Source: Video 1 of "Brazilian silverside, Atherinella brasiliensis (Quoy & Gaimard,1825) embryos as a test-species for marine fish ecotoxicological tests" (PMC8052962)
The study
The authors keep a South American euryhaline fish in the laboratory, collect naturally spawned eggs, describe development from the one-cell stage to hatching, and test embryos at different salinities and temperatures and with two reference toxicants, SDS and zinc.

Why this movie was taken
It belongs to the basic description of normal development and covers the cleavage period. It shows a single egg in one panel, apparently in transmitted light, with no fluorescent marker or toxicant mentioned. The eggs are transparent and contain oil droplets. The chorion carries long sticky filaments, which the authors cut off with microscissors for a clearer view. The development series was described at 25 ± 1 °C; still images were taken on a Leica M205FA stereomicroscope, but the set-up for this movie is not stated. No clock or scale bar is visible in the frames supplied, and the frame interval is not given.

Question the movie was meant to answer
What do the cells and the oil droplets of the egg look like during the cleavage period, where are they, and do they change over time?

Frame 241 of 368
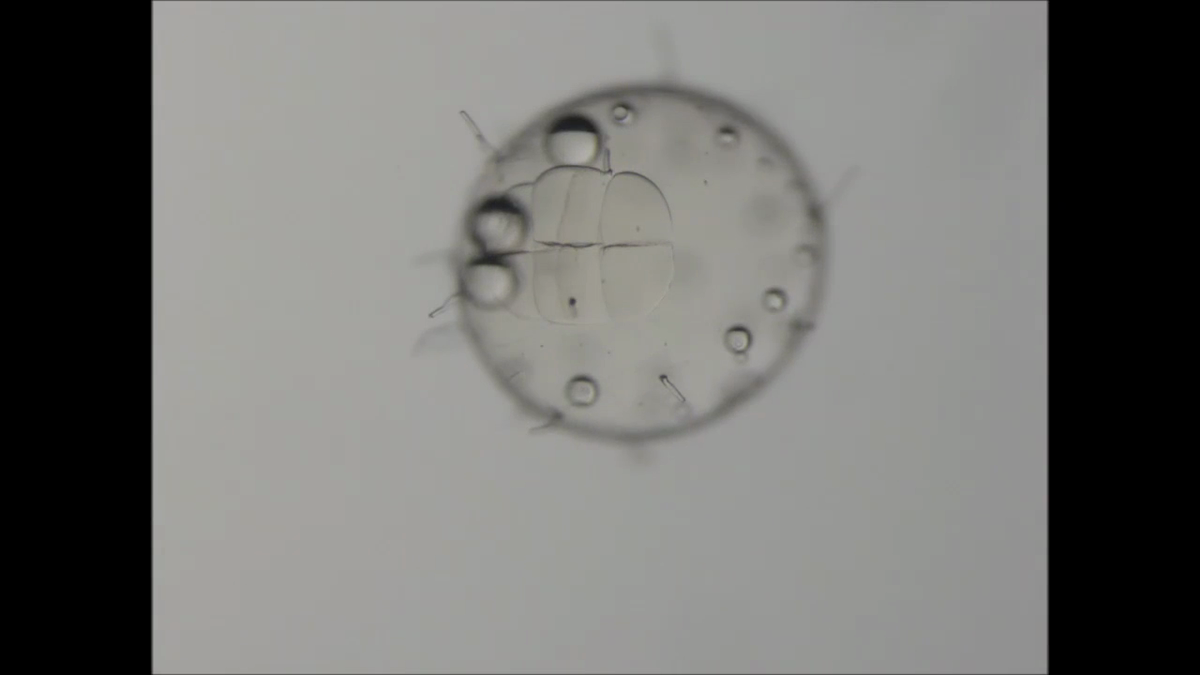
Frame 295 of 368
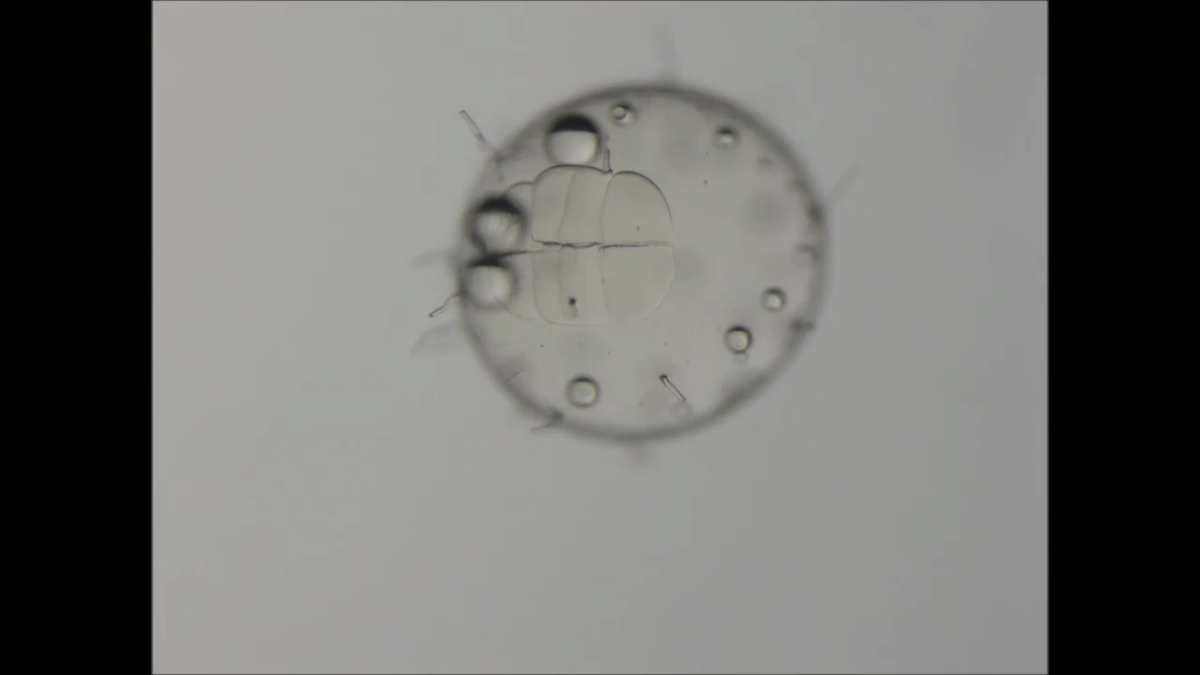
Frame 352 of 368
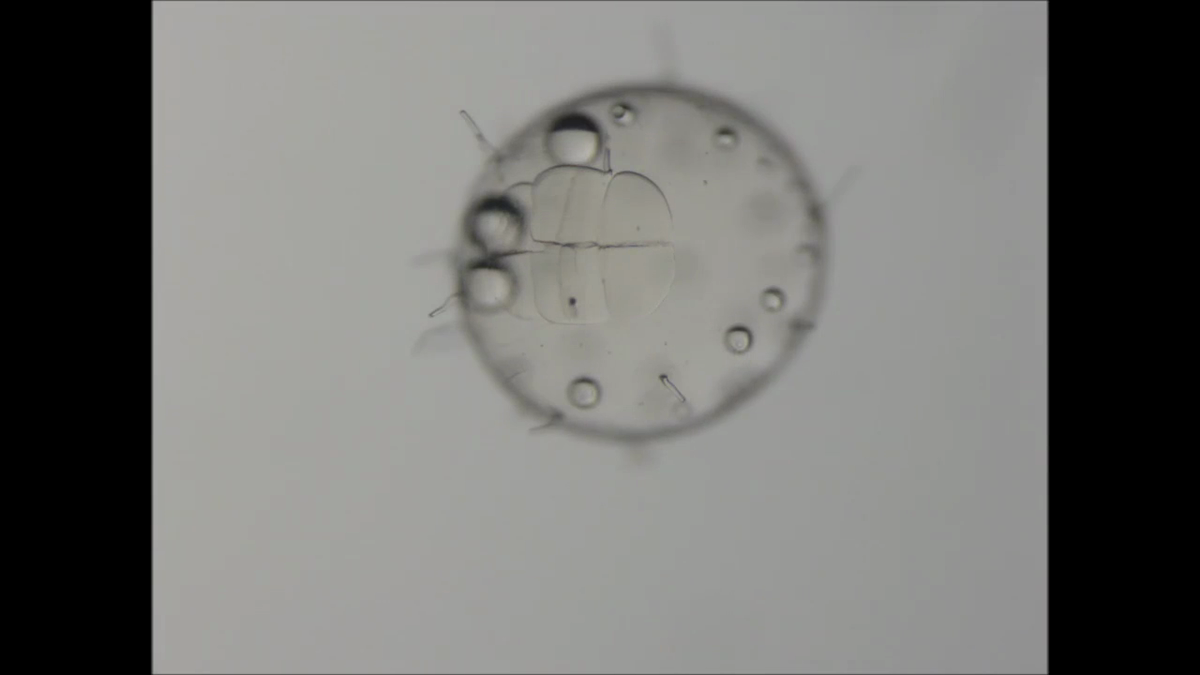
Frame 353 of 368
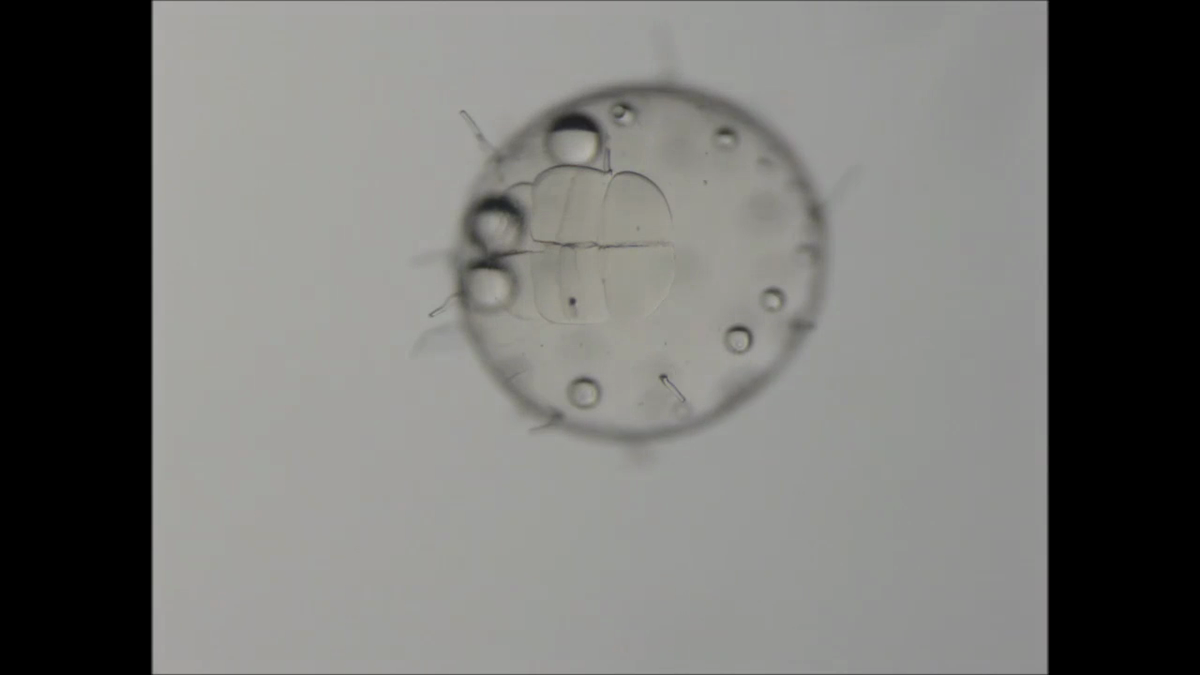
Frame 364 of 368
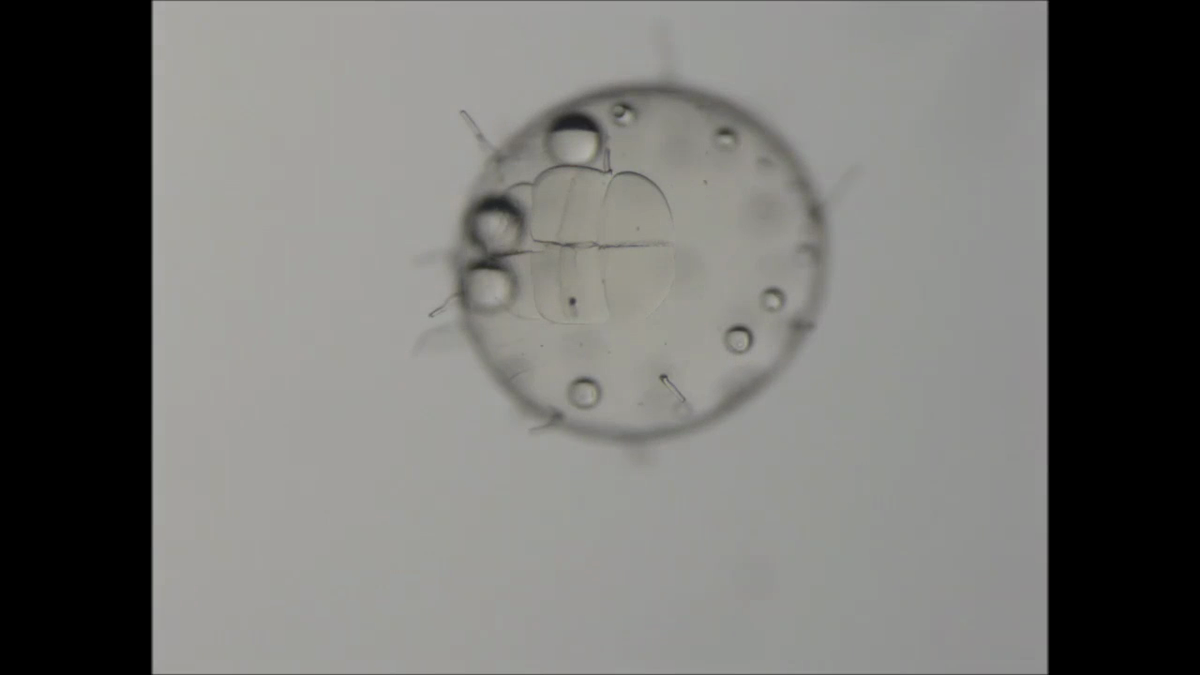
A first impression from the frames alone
A small oil droplet fuses abruptly with a larger neighbour after long contact. Seen: the small pale sphere is still against its neighbour at frame 332 and gone at 343. Earlier frame-by-frame notes put the loss within about two frames near 335, with a recoil of the larger droplet of about 5% of its diameter. The satellite is visible well before this (for example 166, 241, 281), so contact was long and fusion fast. Inference: a thin cytoplasmic or surfactant film separated the droplets and then broke, so film rupture rather than meeting limits coalescence. Other droplets do not visibly fuse. The background does not describe droplet fusion during cleavage, and this event could be one step in how many droplets become fewer. Alternative: the satellite slipped out of view behind its neighbour, but that does not explain the recoil.

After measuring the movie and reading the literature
Two oil droplets merge in a cleaving egg
In one fish egg at the eight-cell stage, a tiny oil droplet that had lain beside a larger one for at least 334 frames vanishes within about two frames while the larger one swells by 2.4% and shifts toward it, as a merger predicts.

Not testable here: there is no lipid dye, no focal stack and no known frame rate. The cause of the event's timing therefore stays open. What follows rests on one fusion in one egg, and one measured fusion in a second egg.

Silverside eggs start with many oil droplets and by the blastula stage show few, often one large one (Fig. 1). The passages found in the paper do not describe droplets joining. The first reader claimed to see this in the cleavage movie, and it is there.

A pale sphere about 12 px wide lies against the lower edge of a 28 px droplet in all sampled frames from 1 to 334. It is smaller and closer at 335 and gone from 336, without return. This is the largest local one-frame change in the egg region and does not coincide with a video refresh.

The neighbour's response separates merger from disappearance. With the satellite masked out, the larger droplet grows 2.4%, against no-event departures of at most about 0.55%, and synthetic dilations are recovered accurately. It also jumps 1.56 px toward the lost satellite before easing back. Two results are weaker. A simpler edge fit shows 2.1% growth, but two comparison droplets rise about 1.5% in it. And the satellite's blurred size predicts anything from 2.5 to 3.8% growth, so oil volume balances only roughly.

The balance is better in the authors' second movie, where droplets of about 124 and 65 px become one of about 130 px; conservation predicts 129.7. Fusion is about 95% likely.

Film rupture as the limiting step is a reasonable inference only. The satellite keeps its vertical spacing to within 1 px for 334 frames, but slides about 3 px sideways and sharpens before frame 150, so a change in depth is possible. A larger overlapping pair in the same egg never fuses in the movie, so apparent contact is common without fusion, or misleading in projection. The gradual swelling over frames 335-341 may be video compression, so fusion speed cannot be read. The paper's 40 min cleavage rounds, with no fourth furrow in roughly 220-260 frames after the third, suggest at most about 9-11 s per frame (inference).

Biologically this is ordinary. Droplet fusion into one globule is stated for medaka, whereas mouse-embryo droplets collide without fusing. What is added is one resolved, size-checked fusion at the eight-cell stage in this species. Staining lipid and counting droplets through focus at a known frame rate, in many eggs, would test whether a film sets the pace.

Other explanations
1. Satellite slipped behind its neighbour or out of focus, about 3%. Against: no reappearance; growth; jump toward it within two frames; steady spacing beforehand; comparison droplets unaltered.
2. Codec or splice artefact, about 1%. Against: event lies between refreshes and survives the one at 361. The codec may still distort frame 335 and the gradual rise to 341.
3. Detachment or breakdown of the satellite, about 1%. Against: neighbour gains size at the same moment.
4. For the mechanism only: true contact came late, so approach rather than film rupture set the timing, about 30%. For: satellite moved about 3 px sideways and sharpened before frame 150, so its depth may have changed. Against: spacing then is steady from about 200 to 334.
5. For the mechanism only: active cellular trigger of fusion, about 10%; no evidence either way.

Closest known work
Nearest: PMC7070833 (opened): medaka oil droplets 'fuse to form one large oil droplet'. Same process; different species, and no single event with size balance in the passages read. What is left as new is only one resolved fusion at the eight-cell stage in A. brasiliensis.
PMC8052962 (source, opened): same movie; many droplets then one, merging not described in passages found.
PMC3238212 (opened): mouse-embryo lipid droplets collide and aggregate but do not fuse; cites cell-line work with fusion over minutes. Opposite outcome, much smaller droplets.
PMC4650301 (opened): zebrafish lipid droplets; no matching event in passages read.
PMC10959951 (opened): hake oil droplet adhesion; not fusion.
PMC11140758 (abstract only): coalescence times of emulsion droplets; physics background.
Silverside, Menidia and killifish searches found nothing closer. The medaka staging paper cited by the authors (Iwamatsu 2004) was not opened.

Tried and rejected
Box-contrast trace of the satellite: uninformative, the box included the larger droplet's rim; replaced by a ring score.
Edge-fitted diameters: two comparison droplets drift about 1.5%, so registration was preferred.
Frame 141 as a second event: a whole-image shift.
Automated ring fit of satellite size: its centre sits near the larger droplet's rim, so it is only a rough size.
Speck moving at 339-351: elsewhere in the egg, unrelated.
A check failed on an import; a check returned nothing and was rerun as a check.

